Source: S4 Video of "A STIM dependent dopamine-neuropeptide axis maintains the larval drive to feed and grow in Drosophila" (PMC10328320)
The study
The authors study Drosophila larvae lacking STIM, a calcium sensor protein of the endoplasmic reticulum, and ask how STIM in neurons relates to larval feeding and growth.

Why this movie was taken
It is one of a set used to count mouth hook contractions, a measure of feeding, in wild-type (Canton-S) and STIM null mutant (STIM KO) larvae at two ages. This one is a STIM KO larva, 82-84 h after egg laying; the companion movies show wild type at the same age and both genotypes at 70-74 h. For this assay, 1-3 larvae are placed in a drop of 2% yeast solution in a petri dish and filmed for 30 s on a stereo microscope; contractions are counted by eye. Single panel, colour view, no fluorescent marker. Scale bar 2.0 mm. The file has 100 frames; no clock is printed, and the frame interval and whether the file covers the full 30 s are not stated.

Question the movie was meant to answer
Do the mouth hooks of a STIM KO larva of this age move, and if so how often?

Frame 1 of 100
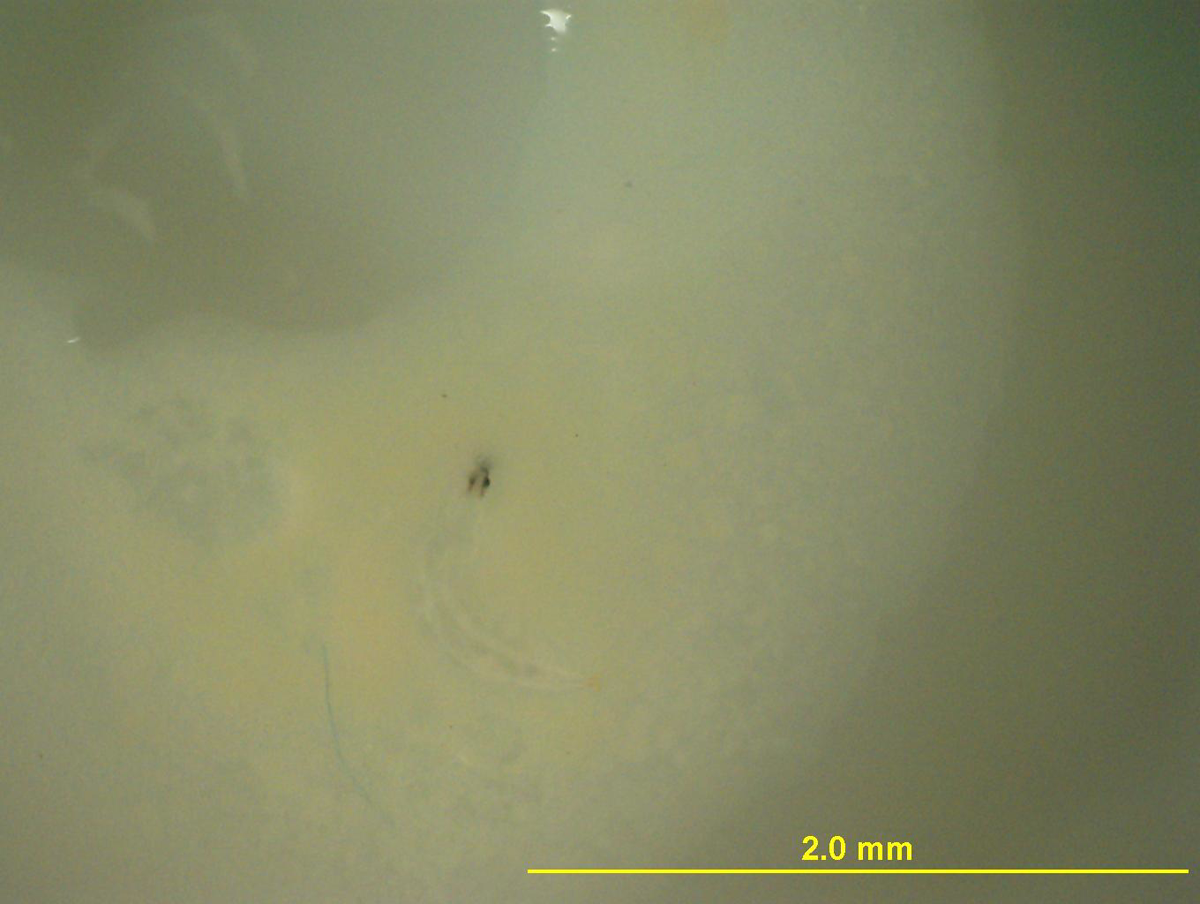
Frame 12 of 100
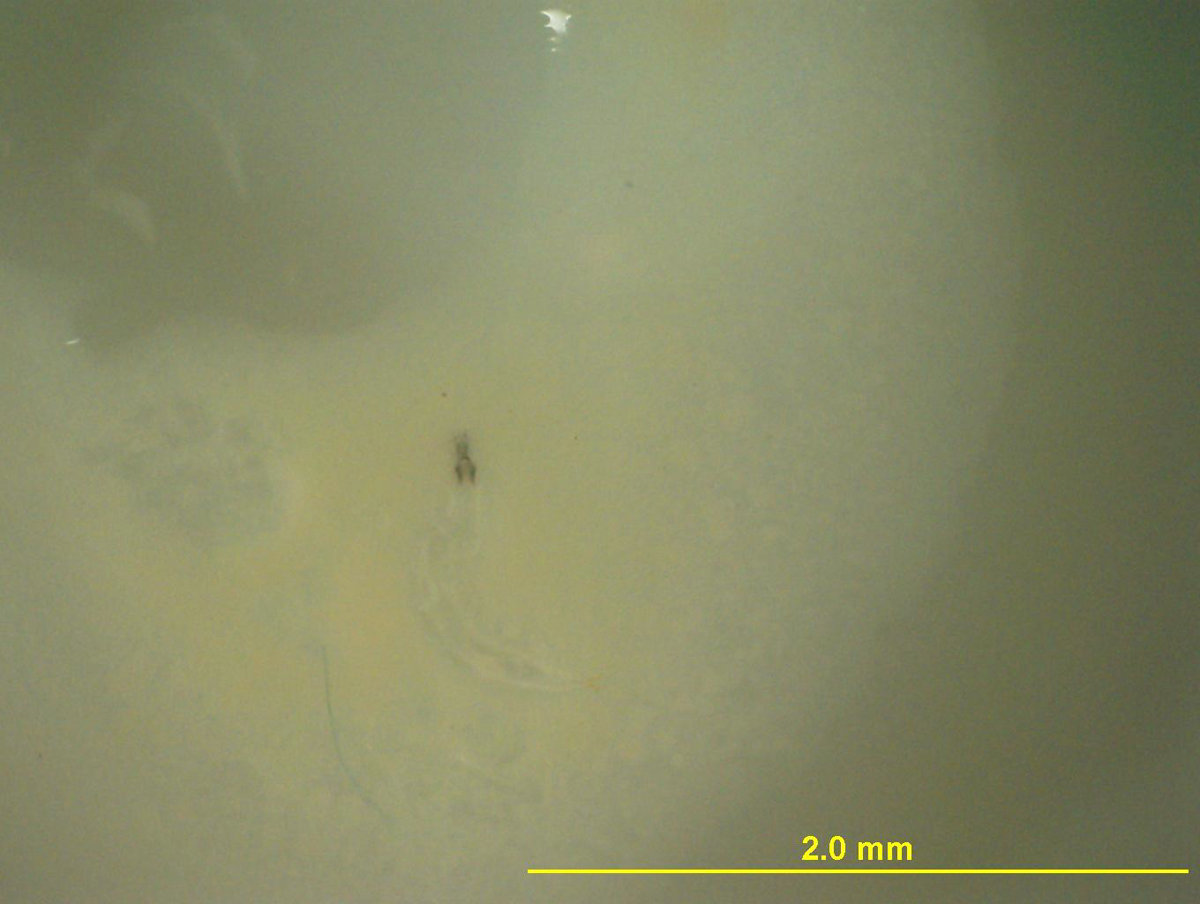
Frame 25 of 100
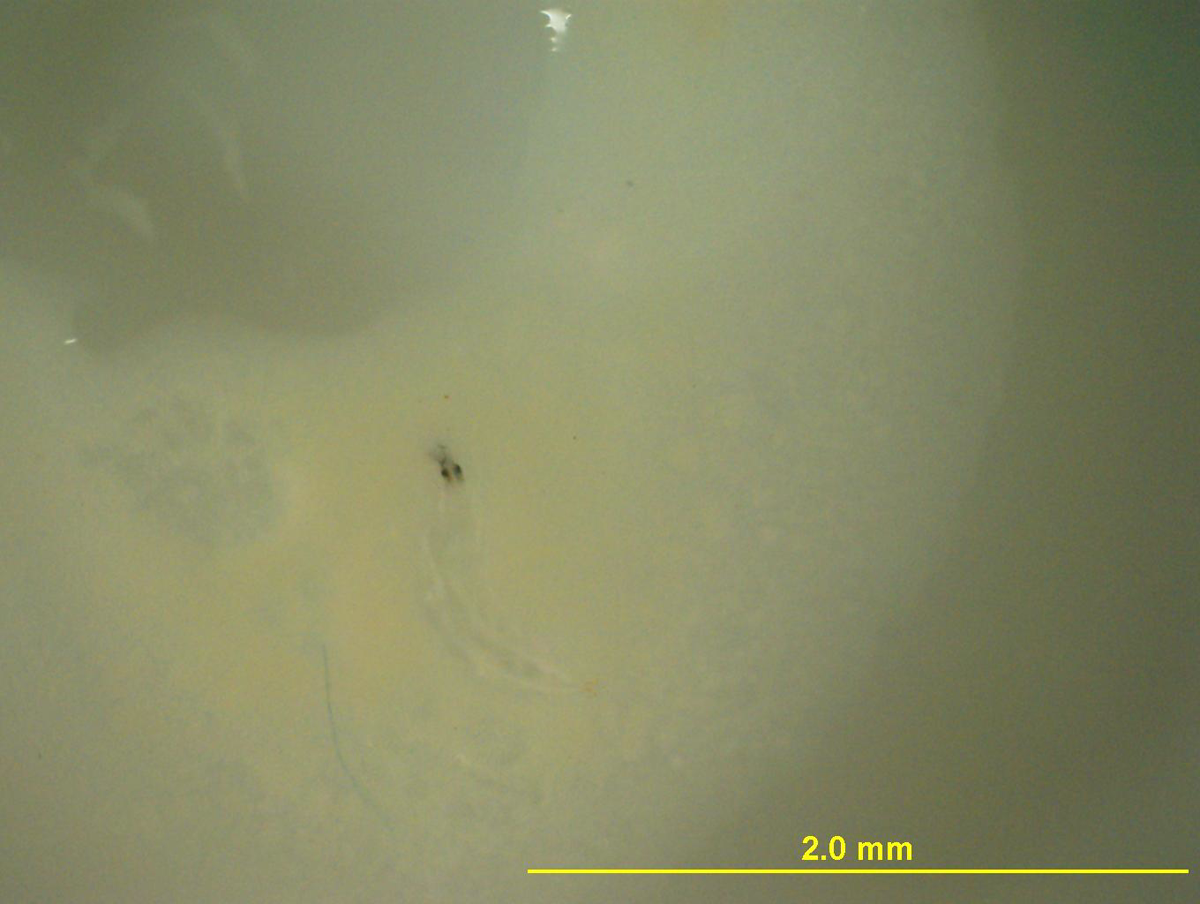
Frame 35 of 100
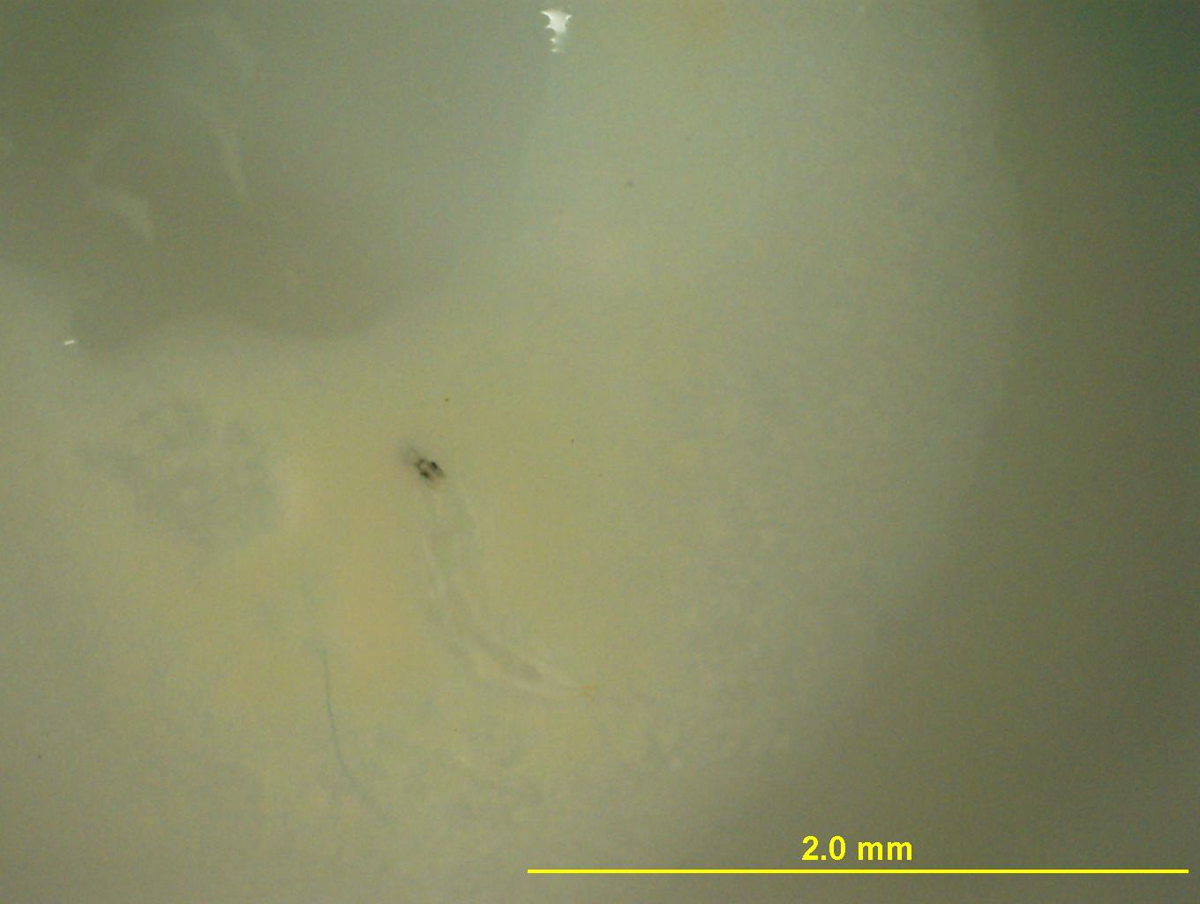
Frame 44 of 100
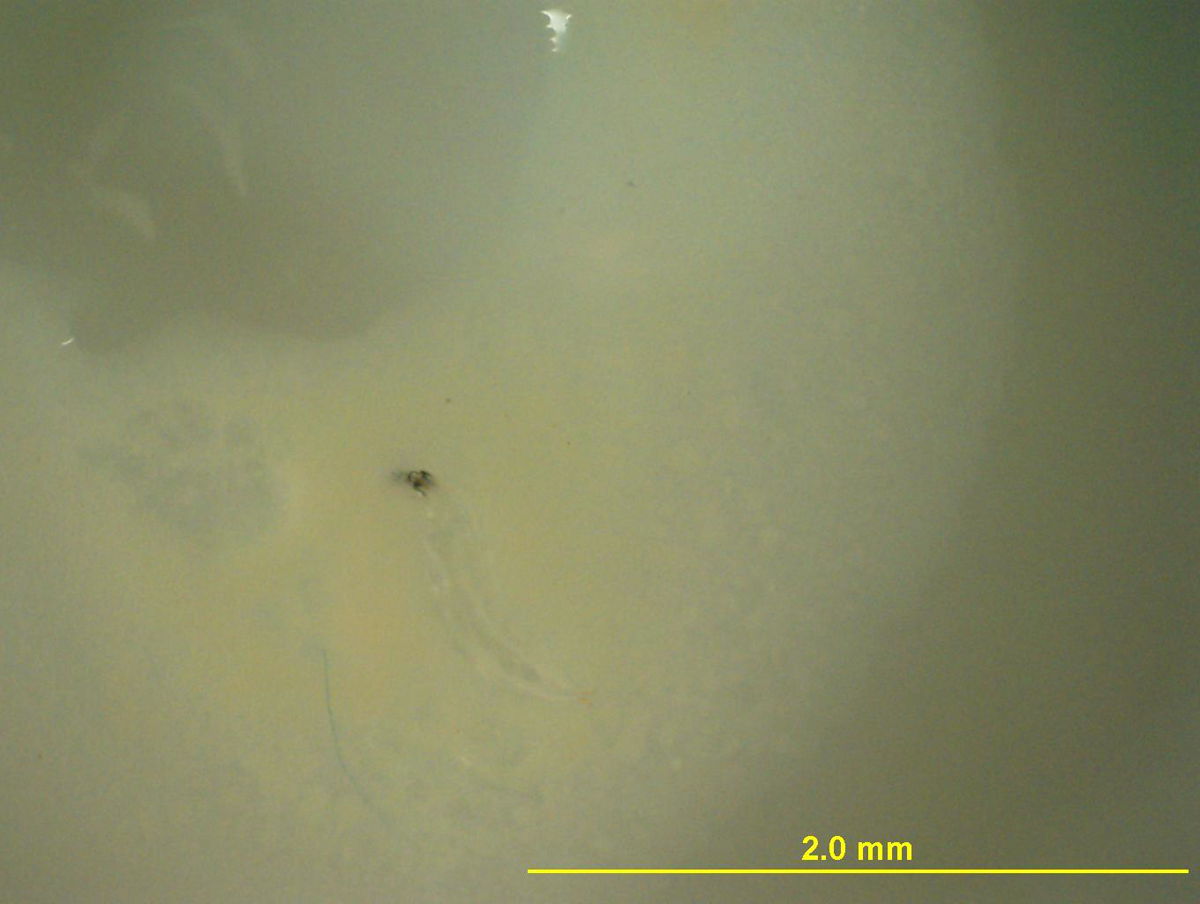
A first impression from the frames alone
Slow bending, recovery and extension persist without any recognizable feeding stroke. Seen: the head swings far toward the outer side of the body's curve until about frame 46, swings back by about frame 70, then creeps forward. No quick fold and return of the hooks appears. The companion movies described in the notes show repeated strokes in a younger STIM KO larva and in same-age wild type. Established: feeding strokes are driven from the subesophageal zone and turning from thoracic segments of the nerve cord (PMC4529123, PMC4446794). Inference: feeding motor output may fail earlier or more severely than postural output as STIM KO larvae age. A pause, a coming moult, general weakness or a head-muscle defect would look the same in one animal.

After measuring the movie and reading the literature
One mutant larva bends slowly without feeding strokes
In one short clip, one fly larva lacking the calcium sensor STIM slowly swings its head through a wide arc and straightens, but makes none of the mouth-hook strokes seen in all five larvae tracked in four companion clips.

The tests that would decide the reader's idea, that feeding output fails before posture as STIM KO larvae age, cannot be run here: there is one larva, one clip, no clock, no time course and no crawling assay. What follows is a description of that one animal.

A larva eats by throwing its mouth hooks forward and pulling them back. In this STIM KO larva (1 of 1 at this age) no such stroke occurs in 100 frames, whereas 5 of 5 larvae tracked in four companion movies stroke repeatedly. Its head skeleton turns smoothly from +20° to -80° by frame 46, returns to about -37° by frame 70, then creeps forward while the tail stays nearly fixed. Skeleton length never changes by more than 3 px per frame; in the younger STIM KO, with a similar-sized skeleton, it changes by up to 26 px and folds about ten times. Drift, repeated frames and brightness change are excluded. Slow ripples in length leave room for tilt or weak retraction.

Fast head motion is 9-29 fold below the other larvae. Slow motion falls less, 1.5-1.8 fold in median and 2.2-3.1 fold in 90th percentile against the two similar-sized younger larvae, but it is the lowest of all six and 3-12 fold below same-age wild type and THD'>dsTH in median. So posture is not spared; it is less reduced, and the ratios are approximate.

The likeliest cause, inferred, is general weakening in the non-feeding class, about 70% of STIM KO larvae at this age, although nearly all are still alive. A pause is a serious rival: the plotted mean is ~19 strokes per 30 s, and another panel for the same nominal age shows ~33, with no visible larva below about 24. The clip is therefore more extreme than either data set, but probably shows only part of 30 s (inference). A shorter frame interval is not excluded. Reduced dopamine synthesis alone gives a milder effect: THD'>dsTH larvae still stroke.

The paper reports the loss of strokes. In the passages and figures read (Figs 1, 2, 3A-D, S1; S2 Table and reviewer responses by keyword) it does not score bending or crawling. That feeding and locomotor programs can separate is known from hugin neurons (PMC4068981), and head tilting is itself a feeding-related pattern (PMC4529123), so head posture is not a clean non-feeding readout. What is left as new is a single-animal description; interest is low.

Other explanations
Shares are exclusive and sum to 100% with the best explanation (45%).
(a) Pause between feeding bouts, 25%. For: plotted mean is ~19 strokes per 30 s, not zero (Fig 1K), and visible STIM KO points in Fig 2I are about 24 or higher. Against: scaling S2, S3 and S5 counts by the plotted rates suggests the file is very roughly 6-9 s (inference), when 4-6 strokes would be expected at 19 per 30 s; but strokes may be bursty.
(b) Feeding drive or feeding motor output lost with posture largely spared, 12%. For: fast motion falls more than slow; contractions are rescued by THD'>STIM (Fig 2I). Against: slow motion is also reduced, lowest of 6 larvae tracked; THD'>dsTH larvae still stroke (~45 per 30 s, Fig 3A).
(c) Shorter frame interval, so little real time is shown, 8%. For: no clock, and all motion looks slow. Against: noise and brightness match S1/S2, indirect only.
(d) Moult-like quiescence, 4%. For: the paper notes contractions dip around moults. Against: KO larvae never reach third instar (Fig 1C).
(e) Hook or head-muscle defect, 4%. Hooks are visible; function untested.
(f) Passive drift or elastic recoil, 2%. Against: debris nearly still, head reverses direction while the trunk keeps straightening.

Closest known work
Nearest: PMC10328320 (source, opened): same decline of mouth-hook contractions in STIM KO. Left as new: only the description that one such larva still bends slowly while not stroking.
PMC4068981 (opened by keyword): hugin-neuron activation suppresses food-intake motor output while locomotor output persists or increases, so separating the programs is known. Differs: acute activation, mainly pharyngeal pumping, no STIM.
PMC4529123 (opened by keyword): feeding generators in the subesophageal zone; brain removal slows all feeding patterns. It counts head tilting as feeding-related, which blurs the reader's division.
PMC2721413 (opened by keyword): IP3-receptor mutants, related calcium pathway, cannot feed normally before growth failure and death; no posture comparison in the matched passages.
PMC5345722 (opened by keyword): STIM KO larval lethal; mouth hooks look normal after dopaminergic STIM knockout; no locomotion in the matched passages.
PMC7043742 (opened by keyword): dopamine receptor Dop1R1 modulates larval locomotion (abstract).
PMC4446794, cited by the first reader, not opened.

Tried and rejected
First ellipse-angle tracker failed after about frame 75 because the head left the crop; replaced by head-centred tracking. Automatic peak counts varied with threshold, and tracking in S1, S3 and S5 had jumps, so stroke numbers there are approximate; the main contrast rests on S2 and direct viewing. Drift, repeated frames and brightness change rejected. The frame interval could not be recovered. Trunk peristalsis was not scored (low contrast). Searches for larval crawling data in STIM or Orai loss and for dopamine-deficient larvae found no direct test.

